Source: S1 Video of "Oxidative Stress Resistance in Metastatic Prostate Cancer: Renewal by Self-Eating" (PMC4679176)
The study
The authors expose PC-3 cells, a human androgen-independent prostate cancer line lacking functional p53, to plumbagin, a compound that generates reactive oxygen species, and follow cell fate, cell-cell interactions, autophagy and gene expression over 48 h.

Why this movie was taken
It is the time-lapse of the treated population (2 µM plumbagin); a separate movie shows untreated cells. Imaging began immediately after plumbagin was added. The method is label-free quantitative phase imaging (Tescan Q-PHASE holographic microscope, 10x/0.30 objective). There is no fluorescent marker: grey level reports cell mass density, from -0.6 (white) to 3.9 pg/µm² (black), so darker means more mass per area. The movie opens with a title card, then shows a single field of view. Red squares mark regions the authors chose to highlight. A clock is printed at top left, probably hours:minutes (33:06 in the last frame); the caption refers to 48 h of treatment. The frame interval is not stated, and many frames are repeats. Scale bar 50 µm.

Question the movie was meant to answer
How do individual PC-3 cells behave, change shape and interact with their neighbours during plumbagin exposure, and what becomes of them?

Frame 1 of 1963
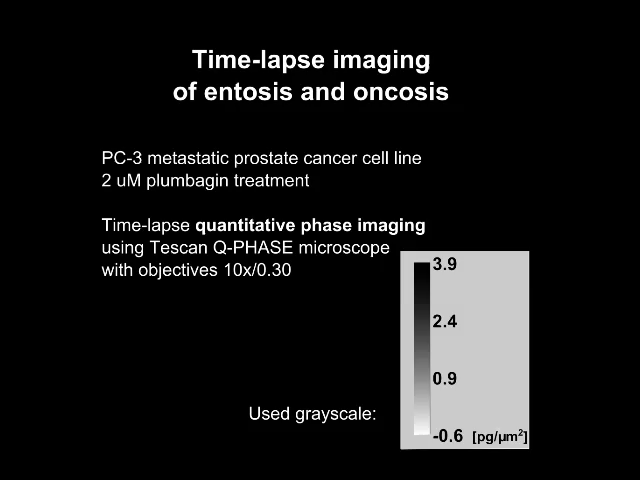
PC-3 cells are adherent, motile prostate carcinoma cells. They spread on the substrate through integrin adhesions, hold their neighbours through cadherin junctions, and use actomyosin contraction to crawl, or to round up for mitosis. Plumbagin is a naphthoquinone known from other work to redox-cycle and bind thiols, depleting glutathione and raising reactive oxygen species. Without functional p53, these cells lack one main route from oxidative damage to arrest or apoptosis, so other fates may matter more.

The title names two, which are the authors' interpretation and remain to be tested against the frames. In entosis, a live cell invades a neighbour, driven by its own Rho/ROCK-dependent contractility, and ends up in a vacuole where it may die, divide or escape. In oncosis, failing ATP and ion pumps let the cell swell, bleb and rupture.

Dry mass density should help separate them: rounding or engulfment stacks mass and darkens a cell, whereas swelling dilutes it and rupture lets mass escape, so both lighten it. Without a marker, though, one cell lying over another could mimic engulfment.

No cells are shown yet, only the title card and mass scale, so their starting state cannot be judged.

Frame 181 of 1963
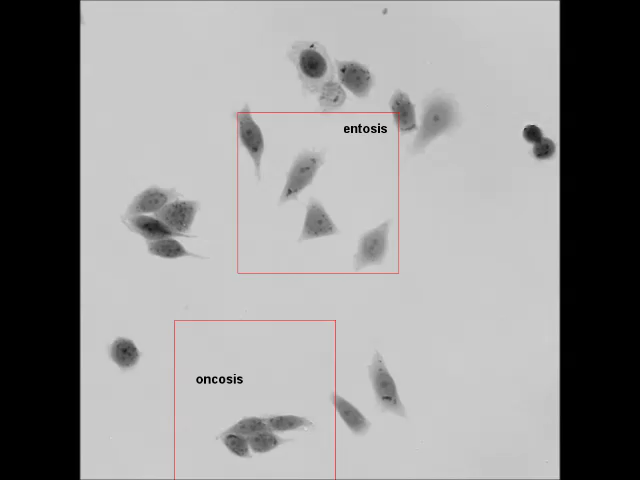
The PC-3 population begins mostly attached and structurally intact. Many cells keep the spindle or triangular shape of polarised cells, with thin tapering ends that suggest adhesion and cytoskeletal tension are still working. Nucleoli show as small dense spots inside several nuclei. The dense cytoplasmic granules are probably lipid droplets or lysosome-related bodies, and alone they are not evidence of autophagy.

Neither labelled outcome has happened yet. The four cells in the entosis region have separate bodies, although a faint, thin process already leaves the lower end of the central spindle cell toward its triangular neighbour. The four in the oncosis region touch without obvious swelling or mass loss, so the labels point ahead.

Above the entosis region, a dense, oval body sits within a pale, lacy cell margin, beside a pale, vacuolated cell. This could be an existing cell-in-cell structure, an overlap or a retracting, damaged cell. The dense round pair at the far edge resembles daughters finishing division, though two loosely attached cells would look similar. Such early variation cannot be credited to plumbagin from this frame alone.

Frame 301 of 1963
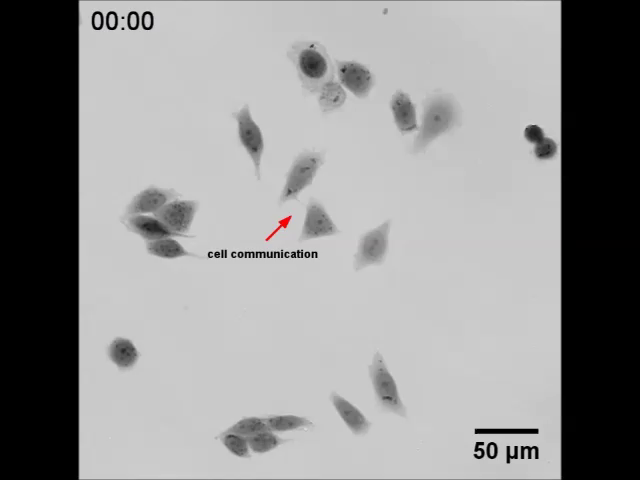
The population has not measurably changed: the clock reads 00:00 and cells keep their shapes, granules and density, so this is still the starting state, before plumbagin has had time to act. The dense body in the lacy cell and the pale, vacuolated neighbour are also unchanged, which fits their being there from the outset.

What is new is the authors' "cell communication" label, at the gap between the spindle cell and the triangular cell, where the faint process from the spindle cell's lower end points toward the triangular cell's tip without clearly reaching it. It could be an actin-based filopodium probing its neighbour, a retraction fibre left by movement or division, or a tunnelling nanotube, which in other work can carry organelles between cells. Mass density alone shows neither open cytoplasm nor transfer, so "communication" remains an interpretation. If the link shortens or thickens as the cells converge, a role in pulling them together becomes more plausible.

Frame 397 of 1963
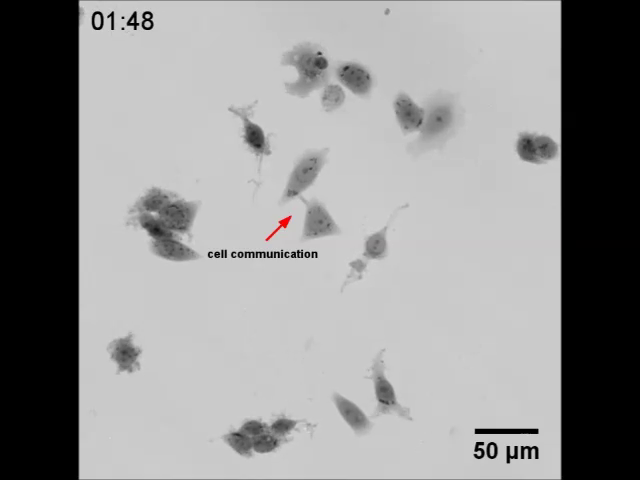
Within two hours, many PC-3 cells are contracting and losing spread area. The isolated spindle cell forms spiky processes by 00:30. The diamond-shaped cell then narrows to a compact body with long tails, and both clusters develop ragged edges. Such tails are probably retraction fibres, still anchored where the membrane withdrew. Oxidative or thiol damage to adhesions and cytoskeleton, or increased Rho/ROCK contractility, could produce this. The compact bodies do not look swollen or emptied, so this is not yet oncosis, and several neighbours keep their shape, so sensitivity varies.

The spindle-triangle link spans the gap by about 00:18 and thickens into a distinct bridge by 01:48, while the cells barely converge. This favours a persistent, growing process over a passive retraction fibre, but does not show pulling or transfer.

The dense body in the lacy cell shrinks as the surrounding cytoplasm gains density. The dry mass of this cell and its touching neighbours stays within about 3%, so mass is being redistributed, probably by respreading, rather than lost; an inner cell breaking down inside the envelope could look similar. The dense pair flattens and lightens, supporting post-mitotic daughters.

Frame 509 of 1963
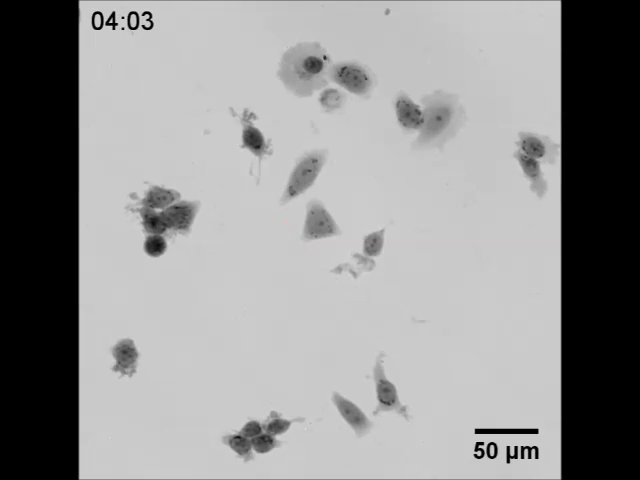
The spindle and triangular PC-3 cells lose their bridge after about three hours. It thins by 03:21 and is gone by 03:39, while both cell bodies stay in place. This suggests a transient protrusion that detached or retracted rather than a cable drawing the cells together, and whether anything passed through it remains unknown.

In the left cluster, the lowest cell goes from spread to a smooth, dense ball within about 20 minutes, between 03:21 and 03:39. Mitotic rounding or abrupt adhesion loss could both do this; division or respreading would separate them. The dense edge pair compacts again, then rolls apart into two respreading cells that still touch at 04:03, so contraction is still reversible there.

The lacy cell closes its notch and flattens into a pale disc. Its earlier dense body fades by 02:33 and a new central one condenses, so this is more likely mass gathering around, or condensation of, its own nucleus than a separate inner cell. The vacuolated neighbour pales centrally, while the former diamond cell's lower process crumples into ragged lobes.

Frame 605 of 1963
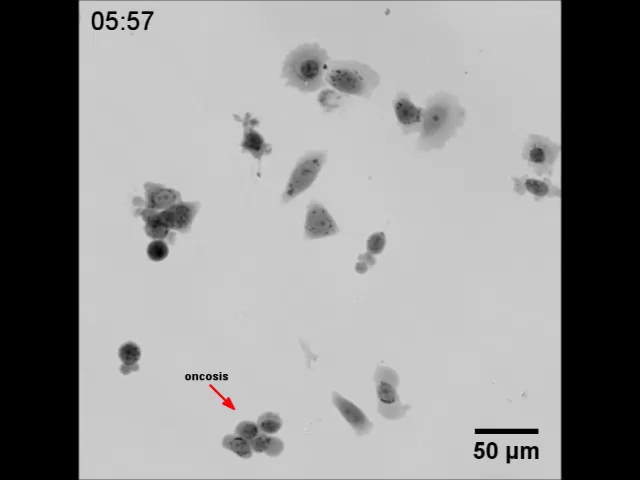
Several PC-3 cells now show features expected of early oncosis: thin or ragged margins become smooth, pale bulges around denser cell bodies. In the labelled cluster, bulges round up progressively after 04:42. The tailed cell beside the lower spindle cell also replaces its tapering ends with broad, dilute lobes. ATP shortage or oxidative damage to ion pumps could let water in, while a weakened actin cortex would let membrane balloon outward. The cells have not visibly ruptured, and blebbing alone does not exclude apoptosis.

The former diamond cell's crumpled process beads and shortens, and the isolated cell at lower left rounds into a dense ball, so contraction and swelling coexist. The left cluster's dense ball has stayed undivided for over two hours, weakening ordinary mitosis but not mitotic arrest. The spindle and triangular cells hold their shape, while the granular cell beside the pale disc extends a lamella.

The two edge cells flatten further and lose contact at about 05:00, each keeping a broad, thin margin on the substrate, so adhesion still works there.

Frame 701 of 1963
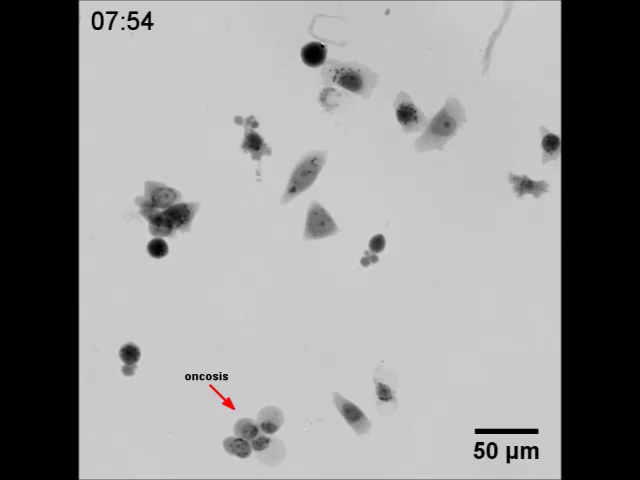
The oncosis reading is now stronger because the swelling PC-3 cells become more dilute as they enlarge. In the labelled cluster, two cells inflate smooth balloons that grow and pale, leaving dense nuclei at one side. The cluster's dry mass holds nearly steady until about 07:06 while its area grows by about a fifth, so this phase is dilution; after about 07:30 the palest balloon also empties. The other two stay more compact, so neighbours fail at different times. The tailed cell is further along: between about 06:33 and 06:51 its lobes fade almost to background around a shrunken core, and nearly half its mass disappears. Water entry through failing ion control could explain the swelling, and the loss of mass means contents leaked through a permeable membrane, though no tear is visible.

The pale disc does the opposite, retracting from about 06:18 and becoming a very dense, smooth ball by 07:45. Its rapid rounding fits mitotic entry or sudden adhesion loss; only later division would decide. The upper edge cell also rounds, while its partner becomes ragged. The left cluster's ball, undivided after four hours, fits mitotic arrest or dying better than normal mitosis.

The spindle and triangular cells remain separate, so entosis has not begun there.

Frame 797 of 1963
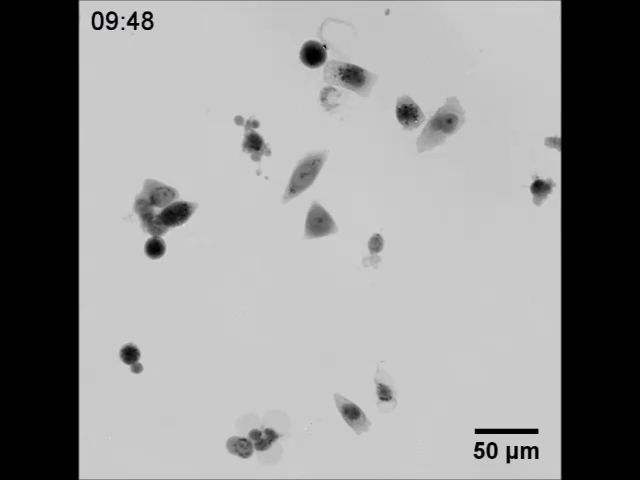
In the oncosis cluster, two more PC-3 cells fail almost together: one balloon empties between about 08:03 and 08:12, and a third cell balloons and empties by about 08:18, leaving a shrunken, dense remnant. The fourth stays compact, so contact alone does not make all neighbours fail together. The ghosts then persist for over an hour, so some membrane envelope survives even though the cytoplasm is nearly empty.

The compact cell with beaded lower lobes beside the triangular cell also fails in two steps. Between 08:33 and 08:51 its body and lobes widen by about a fifth in area while its dry mass stays the same; by 08:57 more than a third of that mass has gone. Paling without loss fits swelling, and the abrupt drop fits a membrane that suddenly becomes permeable, so this resembles oncosis following contraction, although late apoptosis-like blebbing is not excluded.

The lower edge cell keeps reshaping its ragged protrusions, then compacts by 09:30, suggesting active contractility and therefore remaining ATP. The two large dense balls still have not divided, for over two and six hours, which further weakens normal mitosis. The spindle and triangular cells remain apart.

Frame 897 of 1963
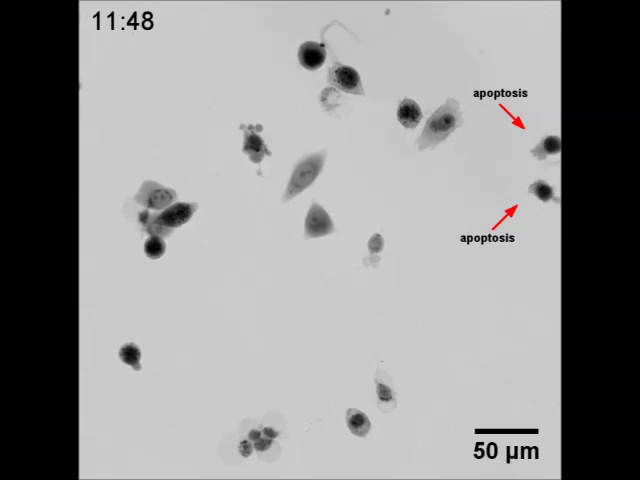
The fourth PC-3 cell in the oncosis cluster now fails too, ballooning and emptying between 09:48 and 10:27. All four have lysed over about three hours, so shared vulnerability or a locally spreading signal is plausible. One left-cluster cell follows, ballooning from about 10:48 and emptying by 11:12 to leave a pale envelope and a shrunken remnant.

The edge pair, newly labelled apoptotic, behaves differently. The lower cell stays dense while lobes extend and withdraw, and it elongates, then compacts; the upper one lies mostly outside the field until about 11:00, then shows a dense body with a pale, shifting lobe. Such cycling needs ATP-driven actomyosin. In apoptosis, caspase-cleaved ROCK1 drives it, but no fragmentation is visible, so apoptosis is plausible, not proven. If they are sisters, inherited protein levels could explain the similar behaviour.

The granular cell beside the large dense ball withdraws its lamella, and the lower spindle cell rounds abruptly after 11:30, so adhesion loss keeps spreading. The two large balls remain undivided; the spindle and triangular cells remain separate.

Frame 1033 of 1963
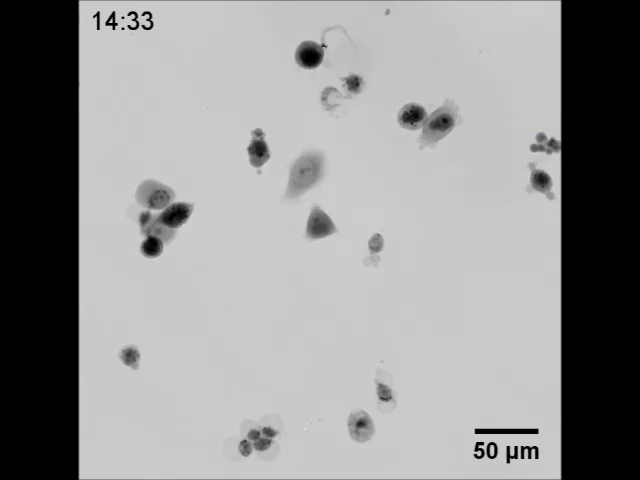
The upper edge PC-3 cell now blebs violently, as apoptotic cells do: after 12:42 its dense body breaks up into round lobes, which by 14:33 form a bunch of small dense spheres that still touch. This fits caspase-driven activation of ROCK1 and cleavage of the cytoskeleton, although caspases are not measured, and because the spheres stay joined they may be large blebs rather than shed apoptotic bodies. Its partner keeps blebbing without such lobulation, so the likely sisters are not synchronous.

The granular cell beside the large dense ball takes the opposite route. It rounds by 12:42, swells by 13:12 and, by 13:39, leaves a shrunken core in a nearly empty envelope, as expected when osmotic swelling ends in membrane failure. The isolated lower-left ball instead loses over 40% of its mass within about six minutes after 14:03, without swelling first, suggesting sudden leakage after contraction, while the lower spindle cell enlarges and pales gradually.

The central spindle cell is also broadening and fading. Its dry mass does not fall, so this is thinner spreading or early dilution rather than leakage, and it remains separate from the triangular cell. Near the upper right, a rounded, swollen cell now touches its spread neighbour, but no engulfment is visible.

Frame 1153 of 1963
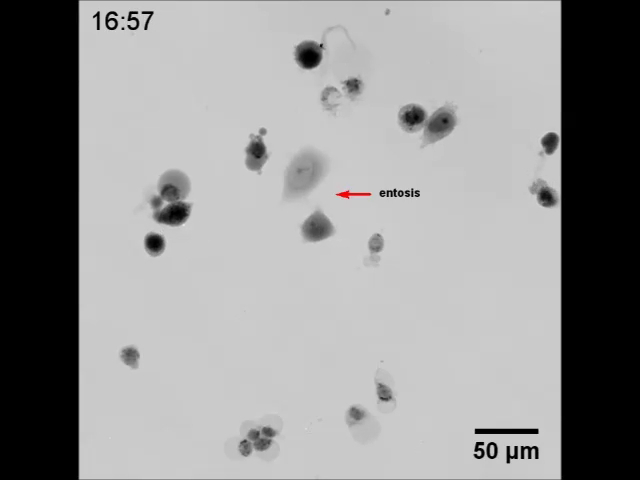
The authors place their entosis label at the gap between the spindle and triangular PC-3 cells, but neither has entered the other. A faint strand joins the triangular cell's tip to the spindle cell from about 15:45, suggesting renewed contact. The spindle cell is broadening and paling as the triangular cell draws in its corners, so the first may be softening while the second stays contractile. Known entosis drives the stiffer cell into the softer one. The spindle cell's dry mass is unchanged, so it is spreading thinner or diluting, as in early oncosis, but not leaking.

Oncosis meanwhile continues. In the left cluster, a pale, spread cell loses most of its envelope between 15:21 and 15:45, probably by rupture, leaving a small remnant; the upper cell's balloon rounds up. The lower spindle cell balloons abruptly between 16:09 and 16:33, ending its slow swelling.

The upper edge cell's lobes regather into one dense body by 16:57, so they were connected blebs rather than shed apoptotic bodies. Apoptosis remains possible. Both large balls stay undivided, and their outlines roughen.

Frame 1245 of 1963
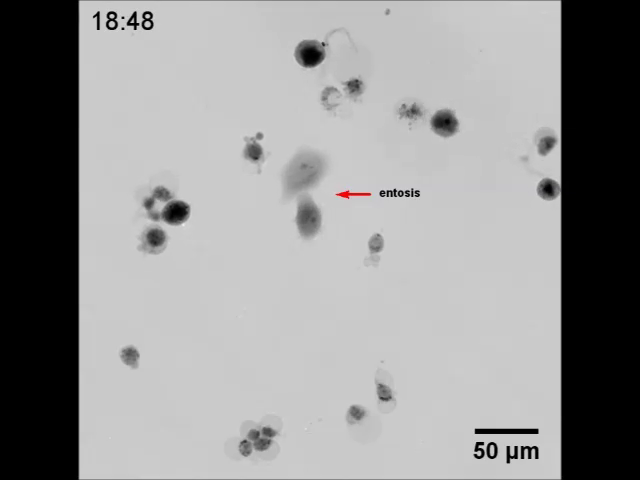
The triangular PC-3 cell now drives the approach to the spindle cell. From 17:15 the strand at its tip broadens, and between 18:27 and 18:48 its rear corners release and its body elongates and shifts up against the nearly stationary spindle cell. Front adhesion with actomyosin rear contraction would explain this. A denser, contractile cell meeting a pale, perhaps softer one is the arrangement expected before entosis, but both outlines remain distinct, so this is contact, not engulfment.

Membrane failure continues elsewhere. The left cluster's upper balloon and a lobe of the blebbing cell beside the spindle cell each empty within minutes, at about 17:18 and 17:33, without expanding, suggesting sudden permeabilisation. The cluster's undivided ball blebs from about 17:24, then gains a pale rim, so it is probably dying, though mitotic arrest may have come first. Near the upper right, the swollen cell empties abruptly by 18:48 while its neighbour rounds up, ruling out entosis there so far.

The upper edge cell grows a pale balloon, so its apoptosis-like blebbing ends in lysis, as in secondary necrosis or oncosis; its partner becomes round.

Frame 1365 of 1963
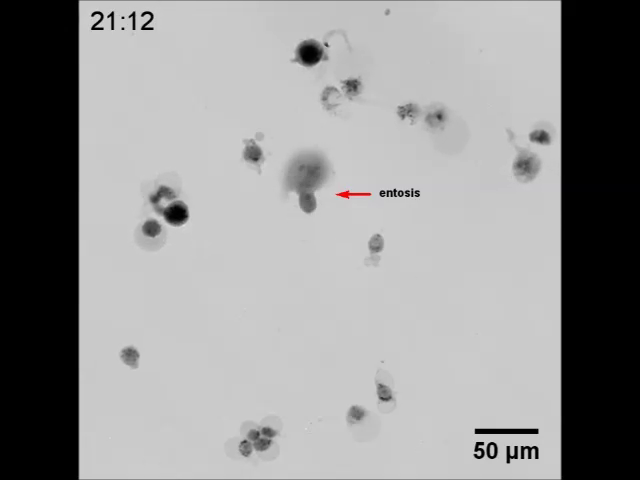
The triangular PC-3 cell now appears to begin entering the spindle cell, the first direct support for entosis. For over two hours it only probes: its leading edge reaches the spindle cell, then draws back, leaving a gap at about 18:57, 19:45 and 20:15, before touching again. At 21:06 its body is still outside. By 21:12 only a small lobe remains outside, narrowed where it meets the spindle cell, which becomes rounder and denser while the pair's total dry mass stays within about 2%. Stacked mass from an incoming cell would explain this; in known entosis, cadherin adhesion and Rho/ROCK-driven rear contraction drive entry. However, engulfment in MCF7 cells takes roughly an hour (PMC10190626), so entry within minutes leaves membrane fusion, or sliding over or under the neighbour, as serious alternatives, and no vacuole is visible.

Membrane failure takes other cells. The left cluster's rimmed ball enlarges its pale balloon as its core shrinks, so it dies undivided. Near the upper right, the rounded neighbour balloons and loses mass abruptly between 19:36 and 20:00. The lower edge cell turns ragged, then broadens and pales, probably early dilution. The large dense ball stays intact, growing small blebs.

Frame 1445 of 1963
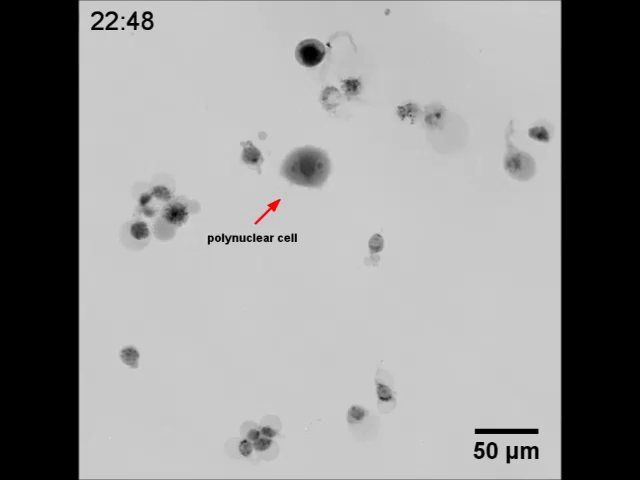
The triangular PC-3 cell's last external lobe disappears between 21:12 and 21:27, leaving one outline that becomes smooth and compact over the next hour. The joint body is little wider but denser, and its dry mass equals the sum of the two cells to within about 2%, so the smaller cell's mass has stayed within it. Two small dense spots flank a dense centre. One lies where the spindle cell's nucleolus was, and the other seems to have come in with the triangular cell, so they are probably nucleoli of two nuclei, which would support the authors' "polynuclear cell" label. No vacuole separates them, so membrane fusion or overlap competes with completed entosis. No division is visible, ruling out failed cytokinesis as the source in this interval.

The joint cell keeps its mass while others fail. The left cluster's last dense ball turns grainy, then loses much density between 22:33 and 22:48, leaving a spiky core and pale balloons, so sudden membrane failure follows long compaction. The lower edge cell gathers its dense contents to one side of a dilute bulge, fitting oncosis. The large dense ball withdraws its blebs, then gains a pale rim, possibly early swelling.

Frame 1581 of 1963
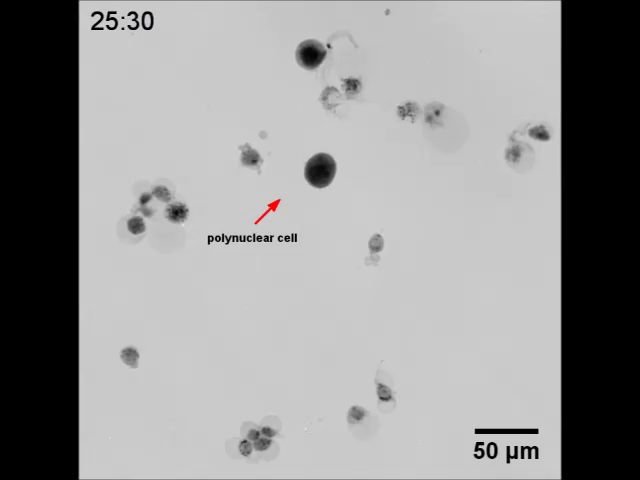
The joint PC-3 cell detaches most of its edge and contracts abruptly. For nearly two hours it stays spread, its dense centre and two flanking spots shifting inside it without a vacuole appearing. Between 24:39 and 25:03 it becomes a smooth ball, losing about 30% of its area while its mean density rises by about a third, so it retains almost all its mass and probably its membrane integrity. Actomyosin contraction with adhesion loss, or mitotic entry, could explain this speed. The other large ball, undivided for some 18 hours, shows that rounding here need not lead to division. The greater thickness now hides the internal spots, so entosis, fusion and overlap remain unresolved.

The left cluster's pale balloon expands and dilutes by 23:15, completing that cell's lysis. The lower edge cell's bulge also pales as its tail crumples. The large ball keeps its pale rim and slowly widens, still consistent with early swelling. Most other remnants barely change, as expected of cells without active contractility.

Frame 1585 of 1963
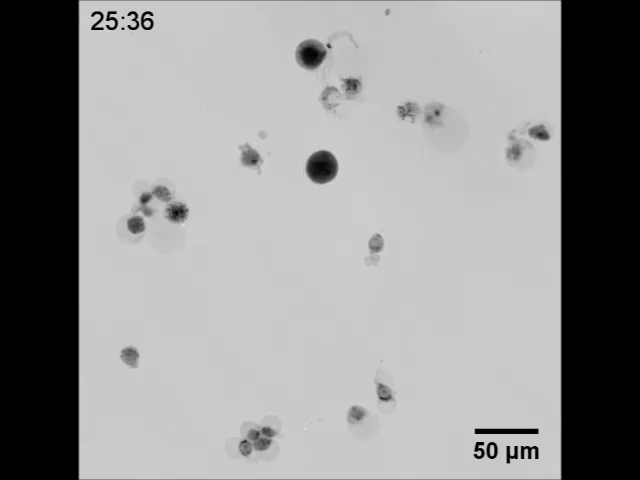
The joint PC-3 cell finishes rounding: within six minutes its slightly oval outline becomes almost circular, and the body shifts a few micrometres. Evenly distributed cortical tension, now opposed by few remaining adhesions, would produce both changes. Its density stays high and its edge smooth, with no bleb or pale balloon, so its membrane probably still holds its contents, unlike the lysed cells around it.

No cleavage furrow appears, but only about half an hour has passed since it balled up, too short to rule out mitosis. A division into more than two daughters would support several nuclei or centrosomes, while swelling would point to oncosis. The internal spots remain hidden, so this frame adds nothing to the choice between entosis, fusion and overlap.

The other large ball and the lysed remnants do not visibly change.

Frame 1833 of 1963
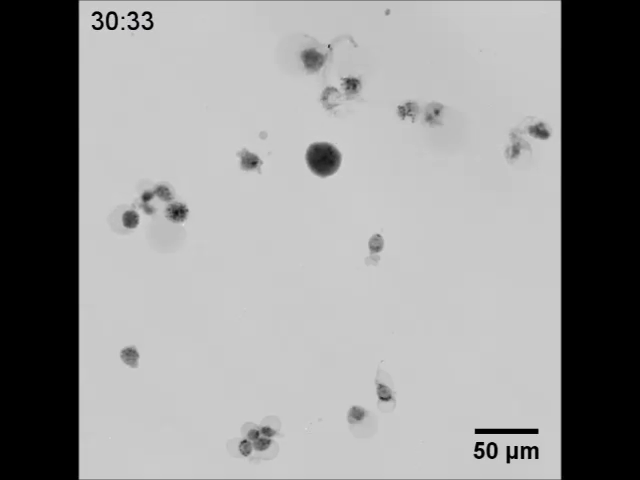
The large dense PC-3 ball finally lyses, undivided about 19 hours after rounding. Between 26:24 and 27:18 its pale margin spreads into a broad balloon, and its core shrinks and loses much of its density. Nearly half of its mass is gone by 26:48, so water entry probably ended in membrane failure and protein loss.

The joint cell outlasts it, staying dense and smooth to about 28:54 while shifting a few micrometres, as a weakly anchored ball would. From 29:45 it widens, pales slightly and becomes less circular, and small internal spots reappear. Relaxing cortical tension with respreading, or early swelling, could explain this; a lamella would favour the first, a balloon the second. Five hours without a furrow weakens normal mitosis but not arrest, and the spots do not settle entosis versus fusion.

Near the upper right, an old balloon fades gradually toward background after about 26:30, so even persistent envelopes eventually lose their contents.

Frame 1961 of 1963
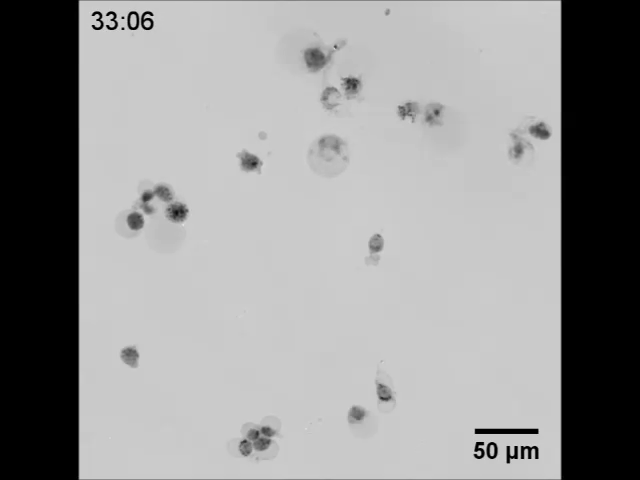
The joint PC-3 cell now dies by lysis, so the pair's merger delayed death at most. A small bleb breaks its edge by 30:57. By 31:27 it is a pale, round ghost only about a fifth wider than before, so dilution alone cannot explain the fading and most of its protein probably leaked out through a failed membrane. This favours early swelling over respreading as the cause of the earlier widening, and it never divided after rounding about eight hours ago.

The ghost has one envelope, with lobed remnants that drift until 33:06, probably because the cytoskeleton no longer anchors them. No intact, dense inner cell is uncovered, which weakens entosis with a surviving inner cell. Fusion, or an inner cell already degraded or lysed with its host, fits better, while simple overlap is less likely. The lobes could be several nuclei, but that is unproven.

The other remnants barely change, so no clearly active, intact cell remains in this field at 33 hours.

